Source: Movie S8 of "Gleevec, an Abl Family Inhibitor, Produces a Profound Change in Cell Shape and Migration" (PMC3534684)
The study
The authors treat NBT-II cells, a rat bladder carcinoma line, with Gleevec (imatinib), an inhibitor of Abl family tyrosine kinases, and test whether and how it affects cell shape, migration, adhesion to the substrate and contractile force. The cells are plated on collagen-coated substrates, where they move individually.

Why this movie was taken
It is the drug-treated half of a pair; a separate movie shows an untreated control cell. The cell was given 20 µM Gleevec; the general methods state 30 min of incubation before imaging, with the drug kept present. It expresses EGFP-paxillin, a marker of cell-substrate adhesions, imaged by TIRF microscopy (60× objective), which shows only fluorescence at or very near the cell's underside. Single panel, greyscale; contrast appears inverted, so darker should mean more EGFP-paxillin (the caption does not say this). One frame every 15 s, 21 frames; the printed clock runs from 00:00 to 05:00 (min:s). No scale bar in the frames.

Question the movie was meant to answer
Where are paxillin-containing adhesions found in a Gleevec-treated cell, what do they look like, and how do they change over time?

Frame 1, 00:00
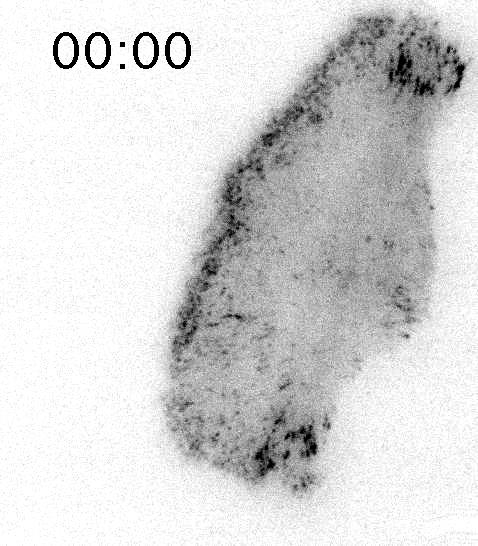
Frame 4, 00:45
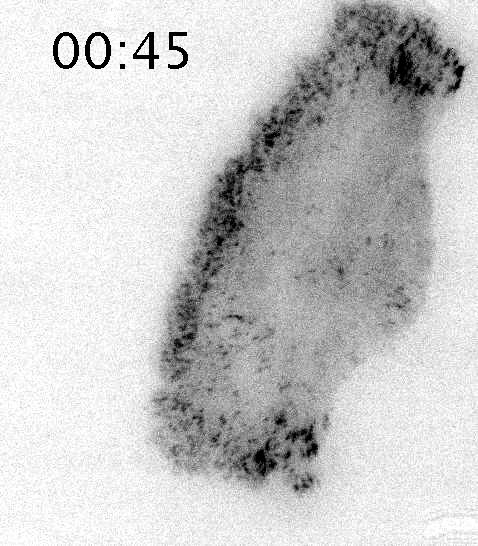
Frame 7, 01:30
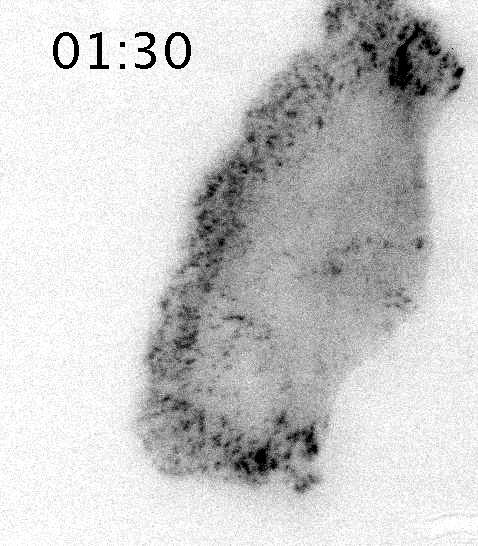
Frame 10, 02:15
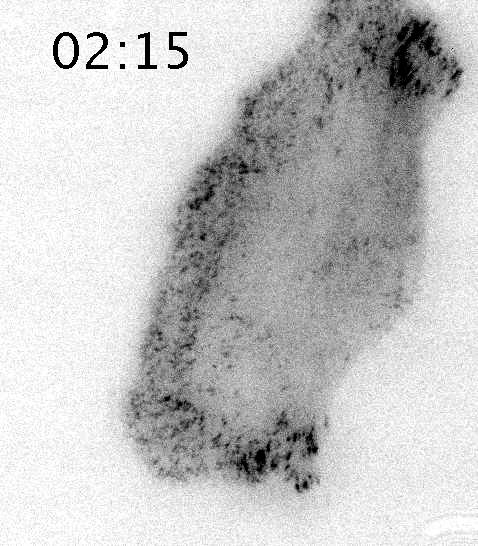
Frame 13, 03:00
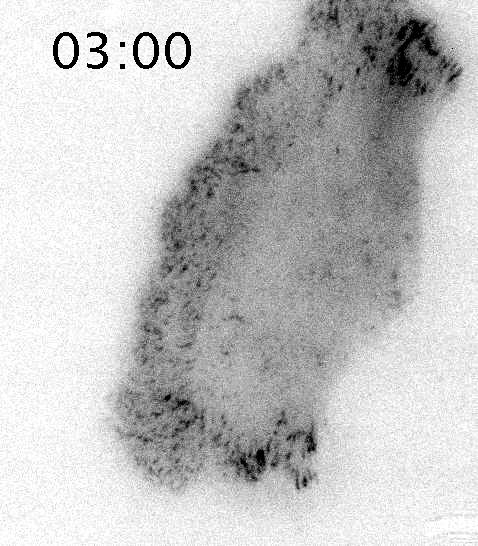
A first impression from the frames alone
The persistent adhesion knot sits where the leading edge was already dented at 00:00. Seen: the notes follow this knot from about 03:00. By eye, a short cluster running roughly across the margin occupies nearly the same substrate position from the first frame, when it lay at the junction of the two bulges. It stays through 05:00, while the edge dents there, fills in and moves on. From about 03:45 a line of spots links it to the newer edge. Inference: one substrate site may first have held the edge back and then been kept as a long-lived contact, or repeatedly re-nucleated adhesions. A local collagen fibre or patch, or a radial actin bundle at the dent, could explain both the dent and the long life. If so, front adhesion lifetime depends partly on place, not only on age or distance from the edge.

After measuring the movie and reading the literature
One front contact site outlasts the moving edge
In one drug-treated cell, one small site near the front holds substrate contacts for all five minutes while the edge moves on, but single spots there may be replaced, and the edge was not clearly dented in front of it when filming began.

The source paper divides paxillin adhesions in Gleevec-treated NBT-II cells by place: small front spots lasting about 70 s, and wing adhesions lasting over 5 min. The first reader saw one front cluster that stayed, and proposed that its site had first dented the edge and then been kept.

Two tests went against that account. First, the edge was not dented there at 00:00. It was slightly convex, and the cluster already lay 14-18 px behind it. The paxillin band is pinched at that point, which probably looked like a dent. A true dent of 5-8 px forms by 00:30-01:00, but 10-25 px to one side. Second, persistence of individual spots is not shown. With a 1-px tolerance none of 59 front spots present in frame 1 reaches the end, and the three cluster spots last 5, 9 and 18 frames; only at 3 px do all three last 21.

What stands is persistence of the site, in one cell. Its centroid stays within a few pixels for 21 frames, the kymographs are unbroken, and two of three spots are above threshold in 21 of 21 frames and the third in 20, while the edge opposite advances about 52 px. Crowding alone does not easily explain it: displaced points in the same band reach the end in 39 of 2,195 cases, against 5 of 59 for spots, three of them here. Yet that clumping has P = 0.15. The supposed linking line is a set of spots left near the passing edge from about 01:45-02:00, not an outgrowth at 03:45.

Does the place matter? The front beside the cluster was slow in frames 1-9 (20-21 px against 27-33 px on the flanking bulges), and a second dent coincides with five long-lived spots. But another stretch was equally slow, long-lived spots also lie under bulges, curvature at birth predicts nothing across 152 spots, and the one positive statistic weakens when the front axis is turned.

The simplest account is the tail of ordinary front persistence, perhaps with local renewal. Five-minute sites are common in the wings (11/26, 20/43) and in the control cell (28/77), and Fig. S3C already shows some front spots outlasting others. The nearest opened work, PMC4167701, ties adhesion survival to local edge history. A collagen fibre or actin bundle remains possible, but neither was imaged, and no second treated paxillin movie exists. Labelled collagen and actin, FRAP, and dents scored blind in several cells would decide.

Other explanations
(1) Place effect, a collagen fibre/patch or radial actin bundle (about 25%). Needed tests, labelled collagen and actin, cannot be run. For: later spots arise on the same line; signal remains at one site even where single-spot tracking breaks; the front beside it advanced 20-21 px over frames 1-9 against 27-33 px on the flanking bulges; a second dent near (183,266) lines up with five long-lived spots. Time-averaged dent depth is greater at long-lived spots (+1.65 px, circular-shift P 0.011, 21 of 125 spots). Against: P is 0.05-0.25 with the axis turned +15 degrees; at -15 degrees only one of three thresholds gave a value (P 0.029) and the rest failed; those 21 spots use the 3-px rule, which crowding inflates. Long-lived spots also sit under bulges; another stretch was as slow (20 px); the persistent signal is a broad patch, not a clean line.
(2) The cluster held the edge back (about 6%). Against: it is behind a convex edge at 00:00 and the dent forms later and to one side.
(3) Geometry: spots at a slow edge stay longer within the band (about 3%). Against: still present about 67 px behind the edge.
(4) Drift, display or fixed-pattern artefact (under 1%). All frames differ, dark clipping is at most 1.3% there, and the two end clusters move in opposite senses by 2-4 px.

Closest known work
Nearest: PMC4167701 (opened in passages). Adhesions on filopodia shafts mature only where the adjacent lamellipodium cycles or stops, and disassemble early when overrun without pausing; it also cites work that first filopodial contacts direct later adhesion sites. Same: place and edge history affect adhesion survival. Different: fibroblasts, integrin marker, filopodia; no filopodium or full pause was shown here. Left as new: only one case of a front site occupied for 5 min in a Gleevec-treated NBT-II cell.
PMC3534684 (source, opened): same system; compares front with wing, not sites within the front.
PMC2535565 (opened in passages): new adhesions locally slow actin flow and advance the lamellum boundary in spreading cells.
PMC3086868 (opened in passages): whole-cell adhesion strength and keratocyte shape.
PMC11743931 (abstract only): model of adhesions stabilised along fibre orientation.

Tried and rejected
Dent as x against y: unsuitable for an oblique front; replaced by contour chords and rays normal to the front at two thresholds. Curvature at birth against lifetime: none. Time-averaged dent against lifetime: P 0.007-0.029 at the main axis, 0.05-0.25 at +15 degrees; two of three -15 degree runs failed. Local advance against lifetime: inconsistent sign, no low P. Cell-body control of 5/4,000 replaced by a fairer in-band displaced control. Tracking tolerance 1, 2, 3 px: single-spot survival collapses at 1 px. S6 as a repeat: abandoned for focus loss. The paper's intensity-based lifetime was not reproduced, so my median of 8 frames is not comparable with its 70 s.

